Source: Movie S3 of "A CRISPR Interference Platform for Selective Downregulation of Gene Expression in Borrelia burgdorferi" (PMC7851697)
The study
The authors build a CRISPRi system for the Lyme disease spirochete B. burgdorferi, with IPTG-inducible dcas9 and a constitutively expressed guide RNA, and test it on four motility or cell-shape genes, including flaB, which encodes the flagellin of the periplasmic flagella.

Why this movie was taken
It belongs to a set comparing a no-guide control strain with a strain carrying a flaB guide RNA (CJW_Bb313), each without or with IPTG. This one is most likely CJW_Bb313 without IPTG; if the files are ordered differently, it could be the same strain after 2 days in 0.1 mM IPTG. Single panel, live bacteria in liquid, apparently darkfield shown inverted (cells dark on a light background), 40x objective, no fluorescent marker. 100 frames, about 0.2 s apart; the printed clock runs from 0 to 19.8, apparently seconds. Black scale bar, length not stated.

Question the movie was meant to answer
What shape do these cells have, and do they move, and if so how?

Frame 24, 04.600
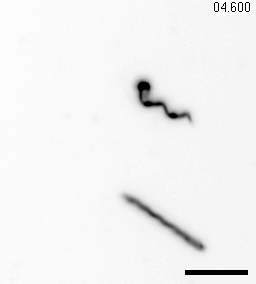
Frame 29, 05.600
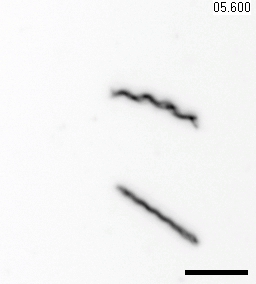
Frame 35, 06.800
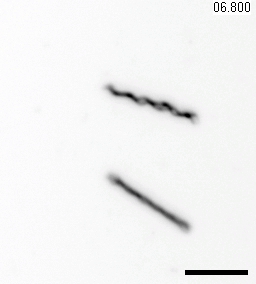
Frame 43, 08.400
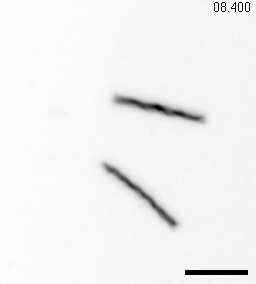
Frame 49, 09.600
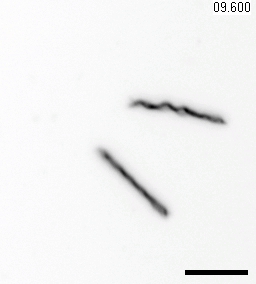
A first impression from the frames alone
The same site folds repeatedly, whether that end trails or leads. Frames show a dense knob or steep kink near one quarter-length position at about 3.0-5.0, 5.8-6.0, 11.8, 15.8-16.8 and 19.0-19.4 s. Between folds the cell recovers full length. At 15.8 s the folding end had just been leading; at 11.8 s it had been trailing. From other work, B. burgdorferi inserts new peptidoglycan at discrete zones, at mid-cell and in longer cells also near the quarter positions. A softer wall at such a zone is one speculative cause. A difference between the two flagellar bundles, such as where one ends, is another.

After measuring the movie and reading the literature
One Lyme spirochete keeps folding near one end
In a single 20-second clip, one swimming Lyme disease bacterium kinked near the same end at four of its five slow-downs or reversals; this fits the known "flex" pause of these bacteria, and why that end is favoured is untested.

What cannot be tested here comes first: the cause. Nothing in this movie shows flagellar rotation, wall growth or stiffness, and the claim concerns one cell.

Lyme spirochetes swim by turning two bundles of internal flagella, one from each end. The first reader saw one cell fold repeatedly at one place. The folding is real: the wavier cell hooks its left end at four of five slow-downs or reversals, three times within the first. In the strongest folds its extent drops from 101 px to 67-74 px and recovers within frames; in the last it only reaches 89 px. The knob is saturated, so I rely on shape and length.

The site is less fixed than claimed. Event averages lie 2.5-4.4 um from the left tip, 0.16-0.27 of body length, a spread of about half a body wave; single frames span 0.12-0.32. The automatic darkest point falls at 0.11-0.32 in 19 of 27 shortened frames but beyond mid-cell in 8. Chance odds for four stalls run from 0.005 to 0.10, depending on how many bends compete. The direction claim is thin: folds in 3 of 3 cases after that end trailed, and 1 of 2 after it led.

Exposure was 200 ms, so I infer that rotating cells blur to rods and slowly rotating ones look sharp and wavy. Folds come in sharp, slowed frames with waves growing along the body, though in the last event the cell slows rather than stops. That fits the flex state in reviews, where bundles turning the same way stop swimming. The control in S1 shortens repeatedly, at deepest to two thirds, without a quarter fold. Its mid-cell is dark even when extended, so it does not show a cell-specific fold site. One S2 cell holds a bend near 0.72, and the neighbour bends near both ends. No other movie opened (0 of 5) repeats the quarter fold.

An inequality between the bundles could favour one end. A soft growth zone is possible, since quarter zones are known, but the position fits poorly. Chance remains open.

The paper uses this uninduced CJW_Bb313 movie only for normal motility. Its stills show hooked cells, controls included, and Methods exclude self-folded cells. I did not view Fig S6 or Movies S7-S8, nor reach the original tracking papers. An ordinary flex with an unexplained end bias in one cell.

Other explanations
Causes of the end bias (all untested; they may act within a flex):
1. Difference between the two flagellar bundles, about 0.35. FOR: bias keeps to one physical end in 4 of 5 events; bundles overlap at mid-cell in this strain. AGAINST: no structure of this cell; the neighbour bends at both ends.
2. Softer wall at a quarter growth zone, about 0.08. FOR: growth zones at 1/4, 1/2, 3/4 in longer cells. AGAINST: site drifts 0.16-0.27 and its mean (about 0.21) is off 0.25; the 3/4 site bends less; cell-cycle stage unknown. S1 gives no support: its mid-cell bright band is also there when it is not shortened (49 of 65 frames).
3. Chance among a few available bends, about 0.25: P up to 0.10, one cell, one non-folding reversal, 8 of 27 frames with the darkest point elsewhere.
4. Contact or local drag at that end, about 0.1: not excluded; the cell drifts and runs both ways between folds.
5. Purely optical knob, about 0.05: AGAINST, up to one third real loss of extent and a visible hook.

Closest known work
Nearest: PMC5318424 (opened), a review: same-direction rotation of both bundles gives a non-directional flex, and swimming and flexing are common in vitro. Same: stall with distortion. Left over as new: only the tendency of one cell to bend most near one end (4 of 5 events).
PMC7225975 (opened): same-direction rotation stops swimming or twists the cell; the two ends may differ (FliG1). No fold position in the passages read.
PMC13393453 (opened): wall insertion at mid-cell and quarters. No link to bending or stiffness in the passages read.
PMC7851697: source.
Original asymmetric-rotation, elasticity and tracking papers did not come up in searches and were not read, so the leftover may already be in print.

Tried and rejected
Darkest point as fold site in tucked frames: rejected, since the path cuts across the fold and saturation flattens the peak; its 8 of 27 contrary frames are reported anyway. Turning-angle maximum: too noisy. First multi-movie run failed and was redone. The neighbour's lengths near the scale bar (f1-11) are not used. Kinks in depleted cells (S4, S5) are long-lasting shapes, not counted as repeats. Corrected from my first draft: S1 reaches 0.67 only in its deepest episode; S1's mid-cell darkness is not evidence for a fold site; the f38-39 reversal is now counted against.

